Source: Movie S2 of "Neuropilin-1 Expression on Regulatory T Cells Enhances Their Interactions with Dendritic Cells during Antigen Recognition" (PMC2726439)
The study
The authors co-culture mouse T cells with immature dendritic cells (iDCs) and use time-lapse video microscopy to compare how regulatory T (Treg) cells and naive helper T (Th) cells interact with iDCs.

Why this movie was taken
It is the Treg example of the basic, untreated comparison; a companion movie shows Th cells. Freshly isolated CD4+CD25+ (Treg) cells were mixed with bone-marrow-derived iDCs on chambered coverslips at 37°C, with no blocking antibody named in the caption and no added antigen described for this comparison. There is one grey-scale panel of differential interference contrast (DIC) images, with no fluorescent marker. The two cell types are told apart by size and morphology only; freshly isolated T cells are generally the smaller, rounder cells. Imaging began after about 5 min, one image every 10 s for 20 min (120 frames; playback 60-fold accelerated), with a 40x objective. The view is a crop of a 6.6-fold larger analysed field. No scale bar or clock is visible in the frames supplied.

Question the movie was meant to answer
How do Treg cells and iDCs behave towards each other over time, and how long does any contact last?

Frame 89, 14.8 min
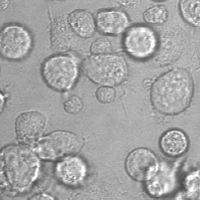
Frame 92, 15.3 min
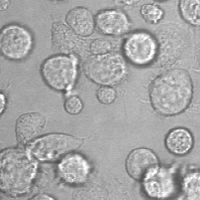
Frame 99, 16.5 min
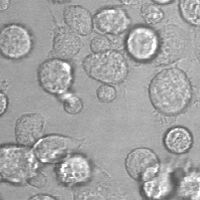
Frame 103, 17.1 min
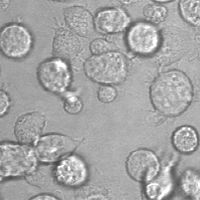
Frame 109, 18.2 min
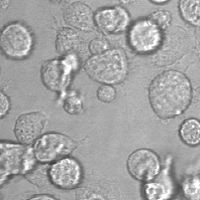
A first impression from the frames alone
A mostly round iDC transforms during its contact with one small cell, and keeps transforming after release. Frames: this iDC stays round for about 14 min, apart from a short ruffling episode near 8 min. It turns angular and touches the small cell at about 14.1-14.3 min. A bright ridge then runs along one side, with protrusions at both ends, and by 19-20 min the body is a faint sheet beside a thick bright mass. The small cell is free by about 19.2 min, yet remodelling continues. Inference: contact may trigger a lasting switch in the iDC, or an intrinsic spreading programme may have caused the contact. The angular shape appears at about the same time as the touch, so the order is unresolved.

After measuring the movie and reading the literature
Dendritic cell reshapes before touching a T cell
In one filmed encounter, a round immature dendritic cell began to change shape on the side away from a small T cell one or two frames (10-20 seconds) before its extension visibly reached that cell, so this movie gives no support for the touch being the trigger, though it cannot rule it out.

What could not be tested comes first. Whether touch changes the chance of an immature dendritic cell (iDC) transforming needs many cells aligned on first touch, and matched untouched cells. These crops hold one clear encounter, so cause and mechanism stay open.

The event is real. One round iDC (radius variation 0.037, maximum 0.072) left that range from frame 85 and went on to a strongly irregular form. Drift, repeated frames or a global focus change do not explain it. 

The order does not favour a touch trigger. In 1 of 1 encounters the upper-right rim, pointing away from the small cell, rose at frame 84 (4.9 SD), and the sector facing the small cell at frames 85-86 (2.7, then 4.7 SD). By eye a protrusion appears up and right at 83-84, and another reaches the small cell at 85-86, retracts and returns. The lead is one or two frames. Against this reading: the outline at frame 84 is still in its normal range; that rim had been bright earlier in the movie; early frames (1-15) held up to 25 bright pixels, a level passed only at frame 93; and the cells had closed to within a few pixels by frames 78-82, so a fine, unseen touch is possible. The big changes also all follow touch.

'Keeps transforming after release' is thin. The bright mass forms by frame 111, before release at about 115-117, and 30-50 s of film remain.

Contact with a small cell is not needed in at least one other case: a round iDC in this movie flattened to a sheet with no small-cell contact seen beforehand, though it touched a large cell. The same iDC also ruffled before any small-cell touch. Ruffling or spreading iDCs occur in all five other movies by eye, but their contacts were not scored, and the best look-alike, in S5, lies beside a small cell, so it does not decide. Some iDCs stay round beside small cells.

I put intrinsic ruffling that catches a passive T cell at about 65%, amplification by touch at 15%, a trigger from large neighbours at 10%, and a touch-started switch at 5%. The source paper already says grabbing by iDC extensions is probably the main route to contact, counts about half of iDCs extending, and shows one doing so continuously (Fig. 4E-F). Figures 1 and 4 and the supplement text were opened; Figures 2, 3, 5, 6 and 7 were not. PMC5404712 describes DC-side actin remodelling in another assay. What is left as new is the frame order in one encounter: ordinary, and of low interest.

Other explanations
1) T cell touch starts a lasting switch: about 5%. For: large changes follow touch; an unseen touch at f78-82 is possible. Against: far-side edge leads (1 of 1); post-release film is 30-50 s. 
2) Touch amplifies a change already begun: about 15%. For: T-facing sector climbs from 4.7 SD (f86) to 19 SD (f95) after touch. Against: the brightest mass forms on the upper, far side. Untested: no matched untouched cells. 
3) Touch by other large cells starts it: about 10%. For: close to a right-hand large cell from about f61, and a flat ruffling cell reaches it from above at about f74-82; first protrusion points up and right; the second spreading iDC also touched a large cell. Against: no fixed delay shown. 
4) A second cell riding over makes the late bright mass: about 3%. Against: mass grows from the cell's own ridge f94-111; no depth data. 
5) Focus or image artefact: about 1%. 
6) Dying or blebbing cell: about 1%; no viability marker.

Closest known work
PMC2726439 (source; opened, nearest): iDC extensions grab T cells; about half of iDCs extend. Left over here: only the frame order of one encounter. 
PMC5404712 (opened, passages): DC-intrinsic WASp-dependent actin remodelling stabilises the synapse; DCs on ICAM-1/MHCII-antibody surfaces pass through a contraction phase of minutes, so DC surface engagement can alter DC shape, which leaves the amplification rival open. Different assay. 
PMC8366227 (opened, passages): review of DC-side synapse actin; passages returned were not specific. 
PMC4855688 (opened, passages): T-DC contact duration by time-lapse; passages read do not treat DC shape. 
PMC3211875 (abstract only): immature BMDCs mainly round, mature ones ruffled; static AFM. 
PMC4549951 (abstract only): shape change of the T cell, not the DC. 
PMC13078997 (abstract only): BMDC subsets with spiky or smooth synapses, CD8 setting.

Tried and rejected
Whole-side right-minus-left brightness fluctuates at baseline (32 +/- 7) and missed a visible ridge; replaced by narrow sectors and bright-pixel counts. Gap texture as a contact clock: rose at f78 with the approaching halo, so not used for touch. Circle tracking fails after about f105. Contact-scored counts of transforming iDCs across movies not attempted: small crops, overlaps, identity by size alone. Lower-right cell and S5 cell rejected as untouched examples.

